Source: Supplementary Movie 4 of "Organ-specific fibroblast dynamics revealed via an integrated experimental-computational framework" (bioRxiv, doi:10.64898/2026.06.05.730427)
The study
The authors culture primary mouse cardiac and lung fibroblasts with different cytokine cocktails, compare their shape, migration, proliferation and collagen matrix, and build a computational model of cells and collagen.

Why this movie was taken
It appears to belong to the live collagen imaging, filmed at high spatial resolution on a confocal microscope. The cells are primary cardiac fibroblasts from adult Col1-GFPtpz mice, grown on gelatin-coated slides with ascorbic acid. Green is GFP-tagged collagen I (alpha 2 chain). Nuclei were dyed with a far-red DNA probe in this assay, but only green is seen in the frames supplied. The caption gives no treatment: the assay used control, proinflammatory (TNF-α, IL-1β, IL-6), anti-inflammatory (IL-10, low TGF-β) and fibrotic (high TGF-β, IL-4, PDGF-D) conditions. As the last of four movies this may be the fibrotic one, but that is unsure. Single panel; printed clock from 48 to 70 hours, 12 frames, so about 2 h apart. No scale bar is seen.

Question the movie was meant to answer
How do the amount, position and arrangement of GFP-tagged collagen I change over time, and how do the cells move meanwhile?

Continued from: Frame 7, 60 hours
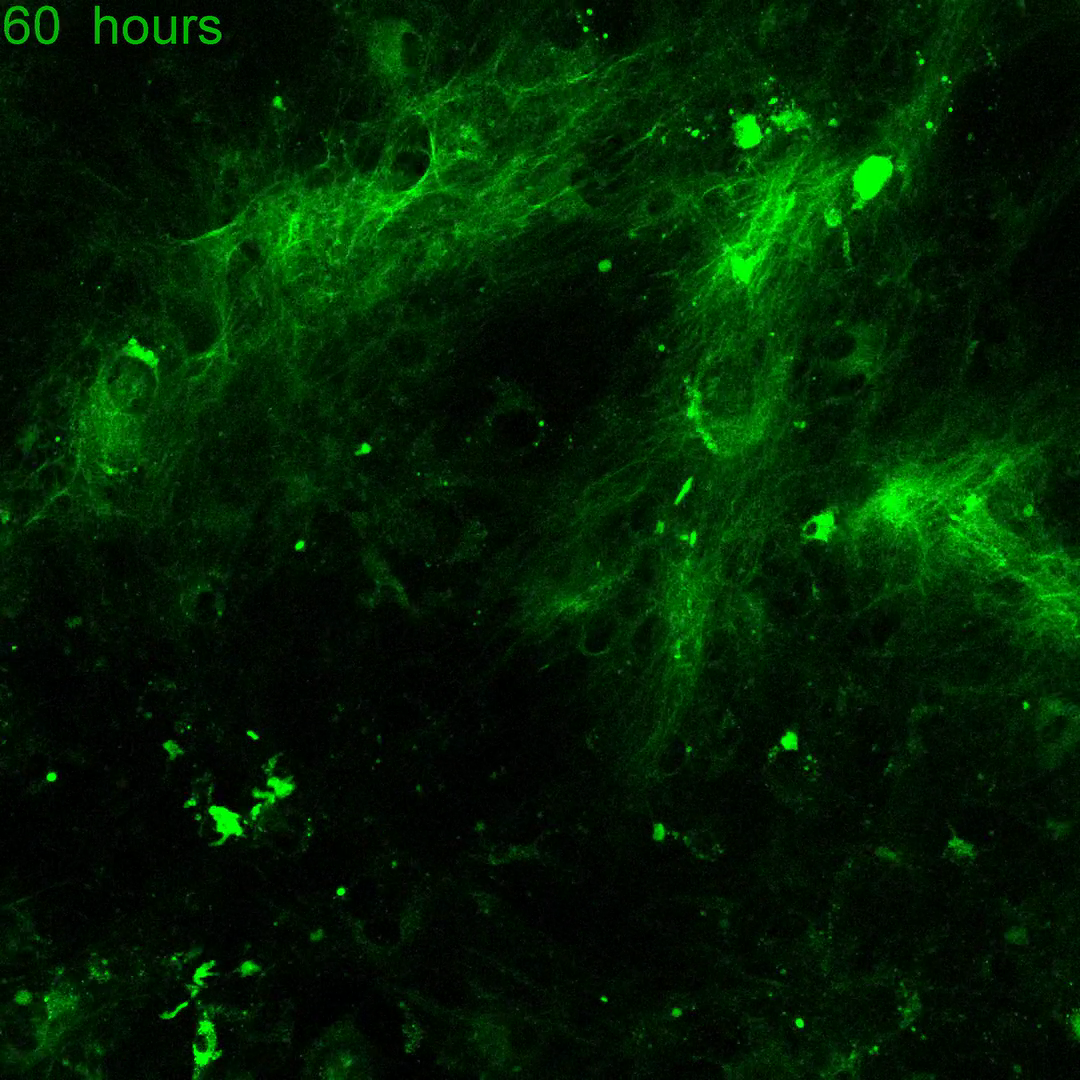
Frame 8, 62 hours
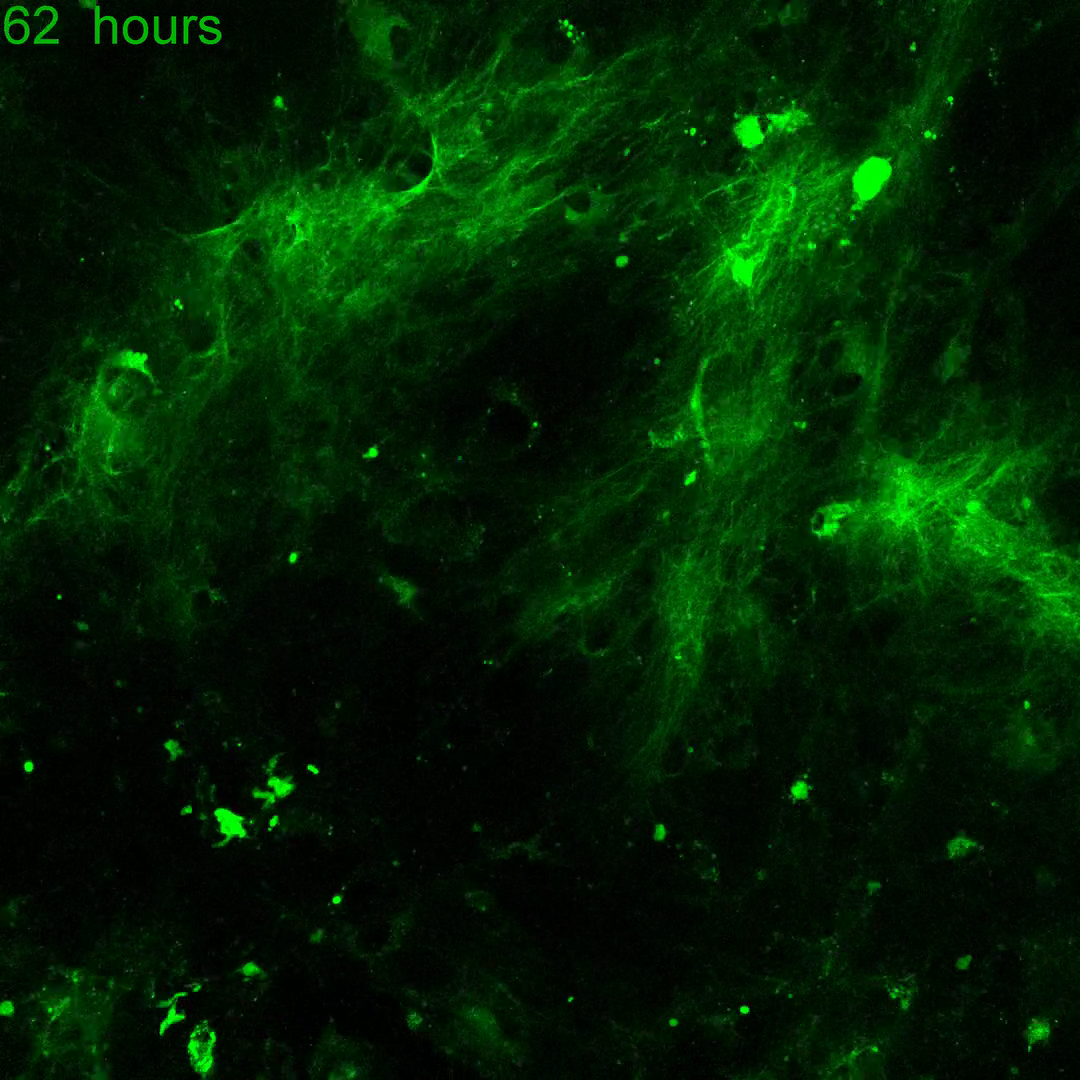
The strongly labelled producer reorganises its edge collagen within two hours. The granular strip along its nucleus becomes a smoother, thin curved line, and a short granular arm now projects outward from it. Pooled collagen may have been stretched along a cell edge or drawn into a fibril bundle, and the arm could be a vesicle-laden process or a new deposit. The nearer rod is shorter and lies closer to this cell, while the parallel fragments nearly vanish. This supports inward pulling with breakage or uptake, though loss from focus remains possible.

The granular cell spreads again toward the third network, keeping its dark hole. The clump that bordered a dark nucleus at 60 hours moves on by nearly a nuclear width. Its puncta are fewer, but its total path since 50 hours is about three nuclear widths, which still favours transport by a cell over a loose aggregate. The faint cell outside the second network resumes a small outward move, making its stop a pause.

A straight strand newly links the region of a dim cell to the third network, perhaps a process or aligned fibrils, and the signal around it rises by about a fifth. The main fibrillar layout otherwise persists.

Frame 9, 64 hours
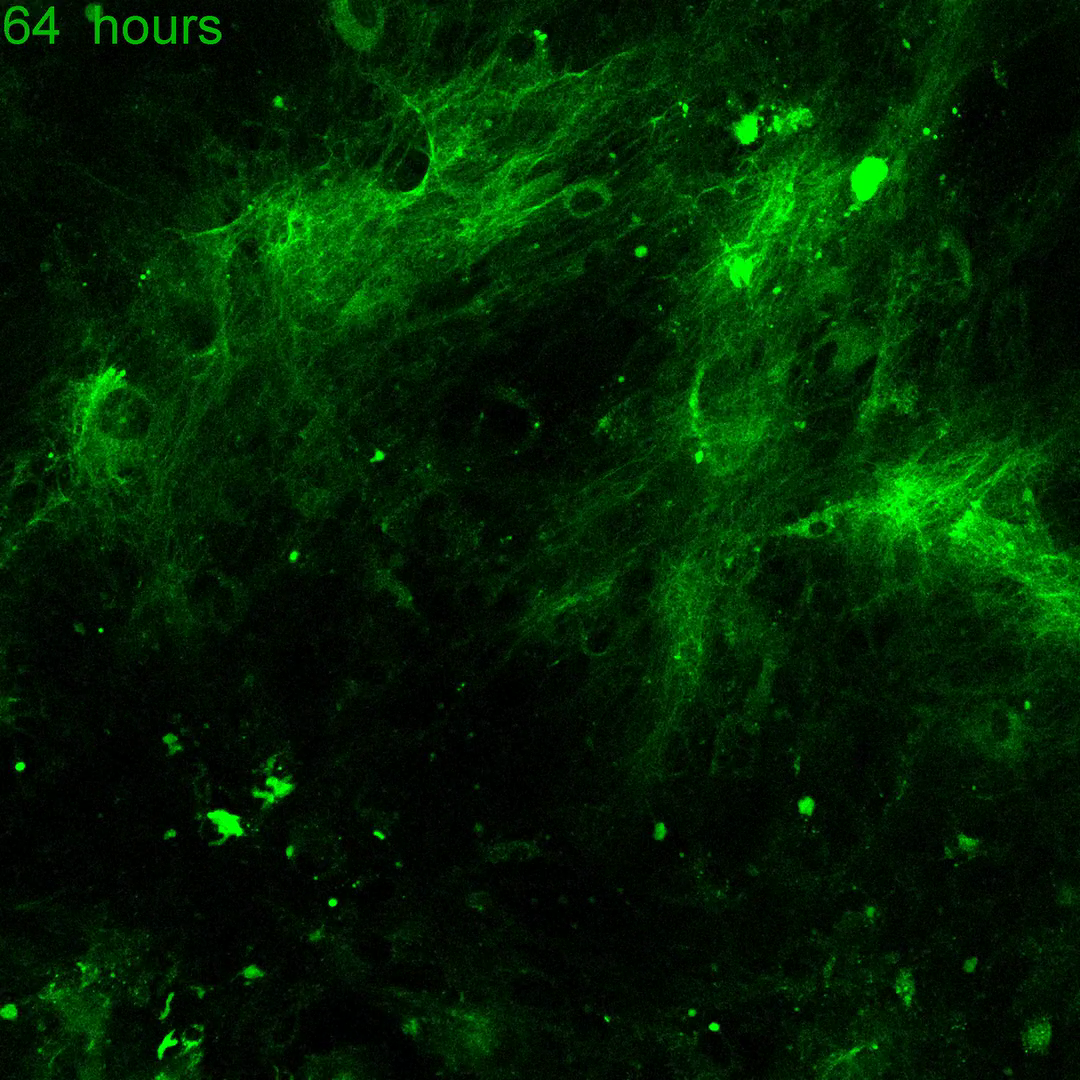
The granular cell beside the third network changes from a compact, spread body into a slender spindle, with one end still joined to the fibrils and a tapered process reaching the opposite way. Its dark hole persists as a smooth oval in the middle of the body, so my vacuole reading now looks weaker; a small nucleus is at least as likely. This shape suits a motile cell carrying collagen, whether made or internalised.

The nearer rod now touches the end of the strongly labelled producer's curved edge, completing its stepwise approach and supporting inward pulling. The producer's granular arm is gone, leaving a faint granular patch farther out, perhaps a shed or retracting process.

In the outer-end cell, the compact collagen patch spreads into streaks along the outer side of the nucleus, suggesting export or drawing out along the cell edge. The faint cell beyond the second network moves farther outward, while the curved bundle stays anchored.

The straight strand near the third network brightens by about a third, and a granular patch of GFP-collagen appears beside it, probably a cell arriving there. Matrix signal rises by about 10% in the second network and stays near zero on the bare ground, so some net collagen addition is likely.

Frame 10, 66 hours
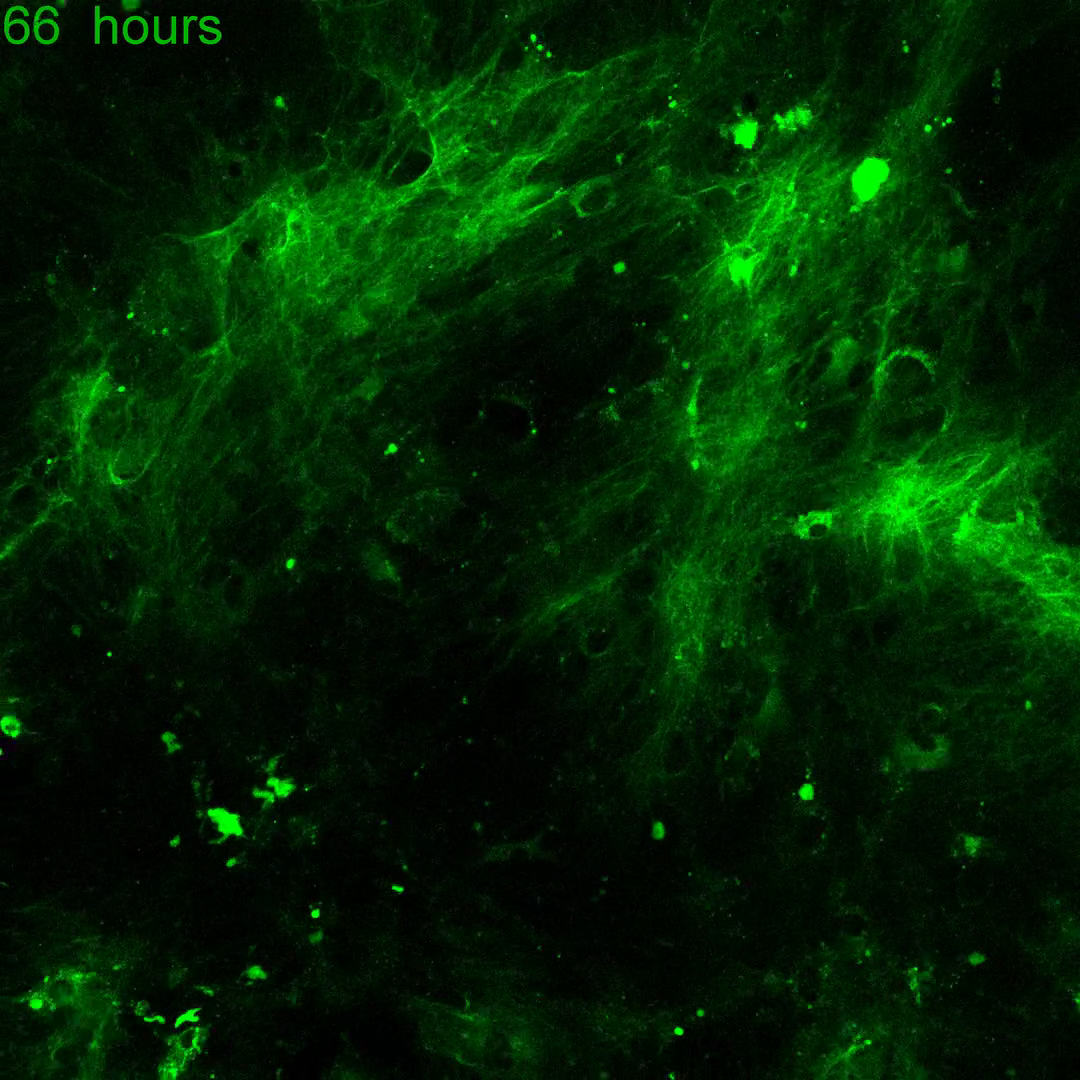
The outer-end fibroblast reorganises collagen around its nucleus while the surrounding matrix stays anchored. Its intense outer streaks become a longer, dimmer strip, and the small hook of collagen present below the nucleus since 60 hours lengthens into a crescent. Export from the pool would fit, but so would internal redistribution or collagen drawn along the cell's margin. The strand reaching outward from this cell is thicker and stronger, perhaps fibrils gathered under tension.

The granular cell withdraws its tapered process and its link to the third network, becoming compact again around the persistent dark hole. This reversal favours repeated protrusion and retraction over steady travel.

Between the producer and the third network, beside the straight strand, the granular patch seen at 64 hours gives way to a beaded arc of GFP-collagen around a rounded dark area, probably the same cell spreading with its collagen along one edge. The faint cell beyond the second network is lost, having left the field or focus, while the curved bundle remains.

Matrix signal rises by about 5% in the second and third networks while the bare ground gains almost none, so the slow build-up of collagen continues.

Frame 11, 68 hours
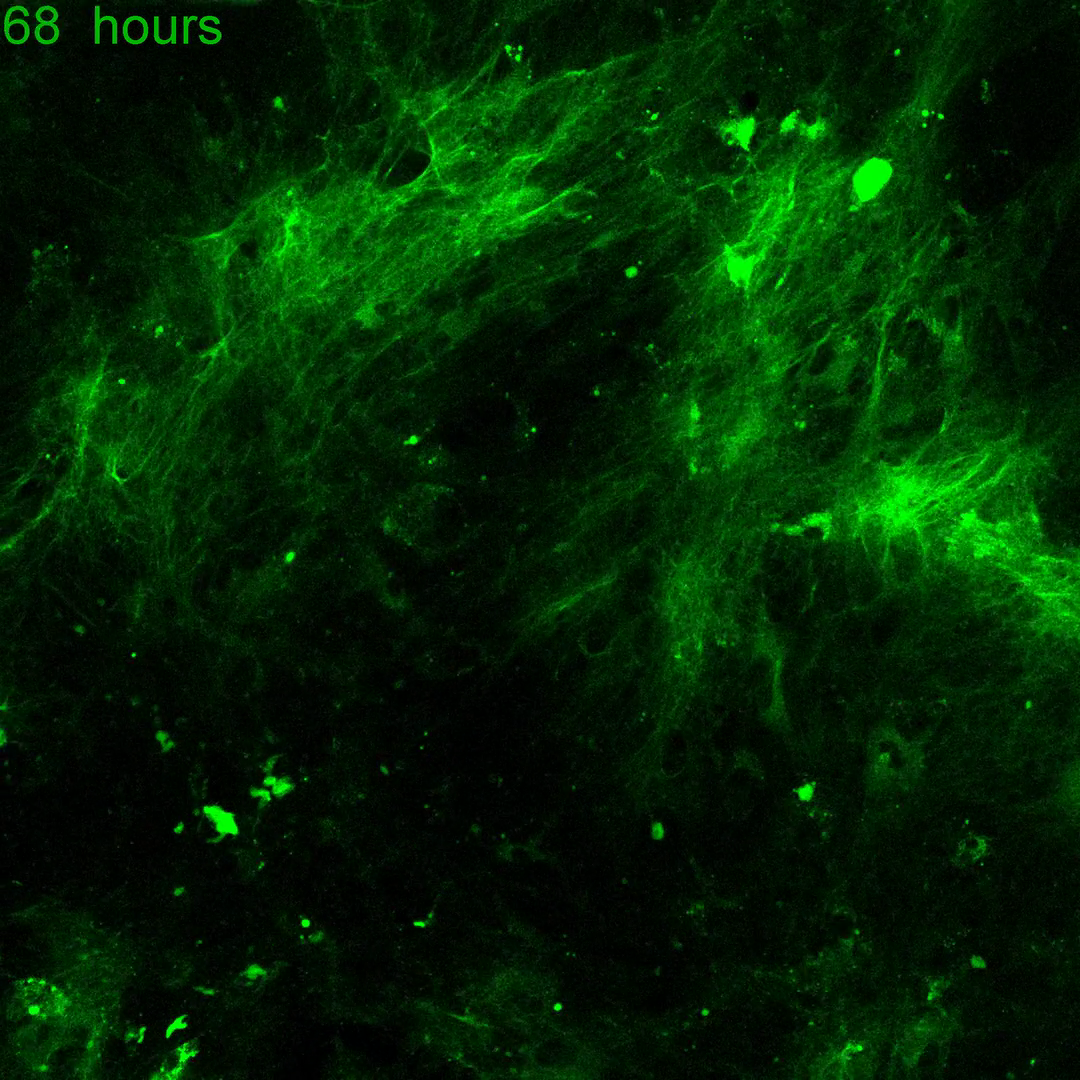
The fibroblasts shift their cell-associated collagen while the fibrils next to them stay anchored. The beaded arc near the third network is gone after two hours, yet the straight strand beside it persists and stands out more clearly. The arc was therefore probably a passing cell's collagen-laden edge, whereas the strand behaves like fixed fibrils, which weakens my idea that it was a process. Granular GFP-collagen now borders a dark nucleus just beyond the strand; this could be the same cell, or a resident coming into focus.

At the tip of the second network, the ring around a dark nucleus has disappeared, leaving forked streaks, so that cell may have moved off its matrix. The outer-end cell loses its clear nuclear outline, while the hook below the nucleus, thin fibrils and the outward strand all remain. The hook therefore behaves as deposited fibrils, and the cell has departed, flattened or exported its pool.

The granular cell again extends a process away from the third network, a further cycle of protrusion. Another dim cell becomes slender.

Around the straight strand, fibrils now fill ground that was dim, and signal there rises by about a quarter. The second and third networks gain 5 to 7% while the bare ground stays dark, so net collagen growth is now the better reading.

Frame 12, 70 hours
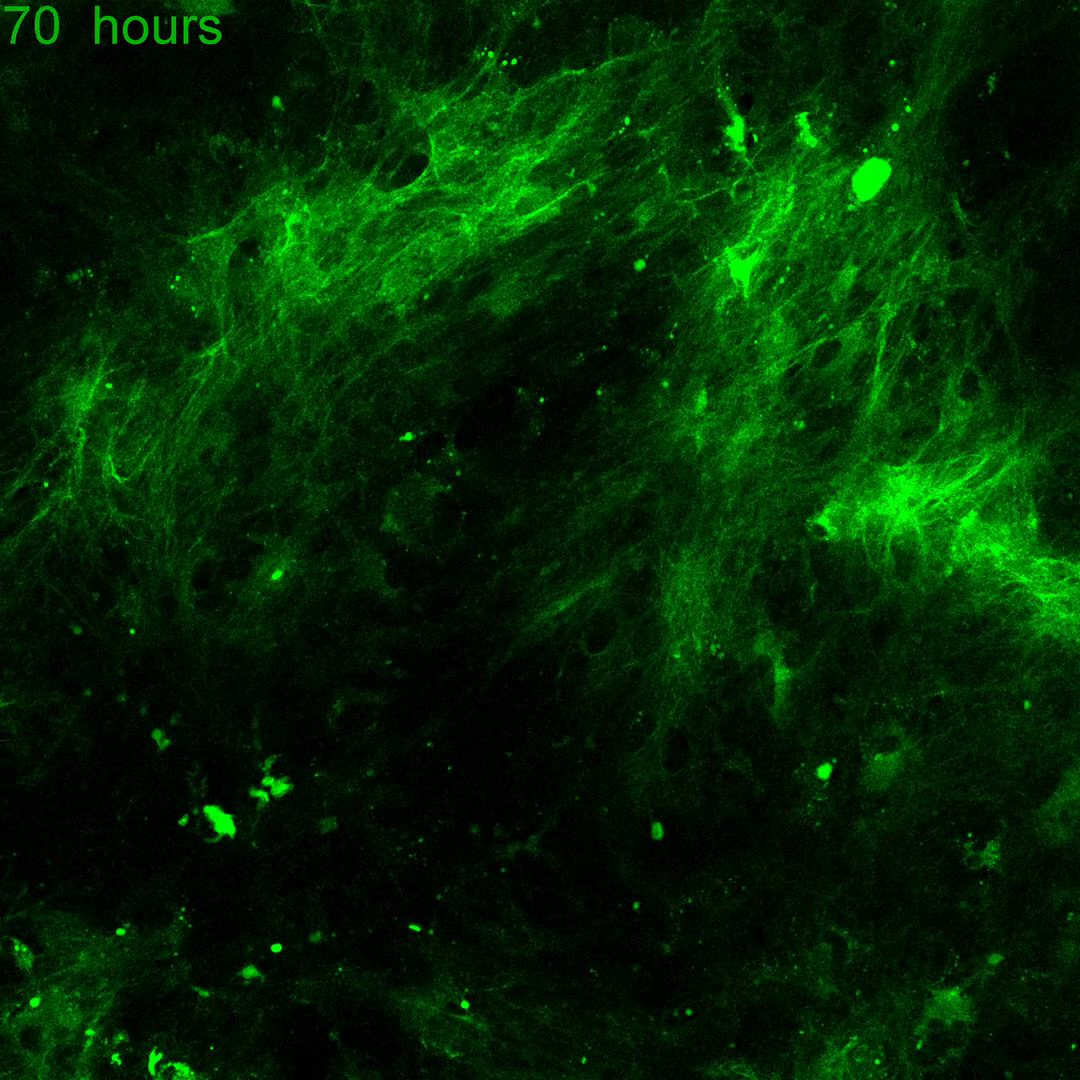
The fibroblasts keep reshaping around a matrix that stays anchored and grows denser to the end of the movie. The granular cell withdraws the process it had extended away from the third network and rounds again around its dark hole, at the edge of the fibrils. This completes another cycle of protrusion and retraction with little net travel.

The clumps above the dense band also reshape: one narrows into a spindle while its neighbour turns and elongates, which fits collagen carried in or on living cells better than inert aggregate. The large smooth body again stays put.

The straight strand persists and brightens. Beyond it, the granular collagen has mostly faded to puncta, and a dark nucleus in faint cytoplasm now lies more than a nuclear width closer to the third network; this may be the same cell moving on or a different one. The strand leading out of the matrix at the field's edge weakens by about a fifth, so part of it may have been a process or a bundle that has relaxed.

Fibrils are denser in the second and third networks and around the straight strand, where signal rises by 4 to 9%, while the bare ground gains none. Net collagen growth therefore explains the change better than a general rise in background.

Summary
Cardiac fibroblasts make collagen I inside the cell and export it, and it assembles into fibrils outside that the cells pull and rearrange. At 48 hours GFP-collagen forms intense pools in a few cells, beside patchy fibrils. Over the next 22 hours these pools empty or scatter while the fibrillar matrix builds up. At 54 hours a producer sits at the outer end of the second network. By 64 hours its pool has swung about half a turn around the nucleus, and by 70 hours its outline is gone and distinct fibrils occupy its place, consistent with a cell exporting collagen and then leaving or flattening. The strongly labelled producer also loses its pool, becoming a thin curved edge by 64 hours and a fibrillar haze by 70 hours. Nearby, collagen rods are rearranged and fragmented from 50 to 64 hours, probably by cell traction. Several granular bodies crawl or change shape. The main networks stay anchored, so the cells turn over faster than the matrix layout.

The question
Amount rises. From 48 to 70 hours the mean signal grows by nearly half and the area holding clear GFP-collagen goes from about 25% to 44% of the field. The gain is local: the second network nearly doubles, the third more than doubles, and the area between the third network and the dense band rises more than threefold. The dense band gains only about a tenth, mostly after 66 hours, and the bare ground stays dark. That pattern, and the steady brightness of a fixed spot, argue against a change in imaging gain; focus could still contribute in places. In the study's three companion movies over the same hours the mean signal falls by a quarter to a half or rises only about 10%. Their conditions are not stated, so no cytokine effect can be drawn. Position is stable and fibrils become more distinct along existing directions. Movement is seen only in cells with GFP-collagen or dark nuclei, and two-hour gaps break many tracks.

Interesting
First, the granular cell at the third network protrudes and retracts repeatedly from 52 to 70 hours, moving little after 60 hours, while another clump with puncta around it travels about three nuclear widths between 50 and 62 hours. They could be small fibroblasts or macrophages carried over from the heart. Macrophages can take up collagen, and in another study monocytes and macrophages from GFPtpz-collagen mice made labelled collagen themselves (PMC6992796). Confidence is moderate that they are living cells and low on identity. CD68 and PDGFRα staining with a lysosome dye would test this.

Second, a rod moves stepwise toward the strongly labelled producer from 54 to 64 hours as its neighbour fragments. This suggests local pulling and turnover, with moderate confidence in pulling and low confidence in breakage. Imaging every few minutes with labelled adhesions, with or without myosin or protease inhibitors, would separate them.

Third, a curved bundle forms between 48 and 54 hours along the edge of a collagen-poor cell and stays after that cell has apparently left. The space inside fills with dim signal at 56 to 58 hours, then a dark, fibril-poor pocket opens there and persists from 60 to 70 hours. Osteoblasts in culture push collagen outward into holes and then add fibrils around the rim (PMC6759523); a fibroblast may do the same here, or the pocket may be a gap under tension. Membrane and nuclear dyes, then laser cutting of the bundle, would test both.

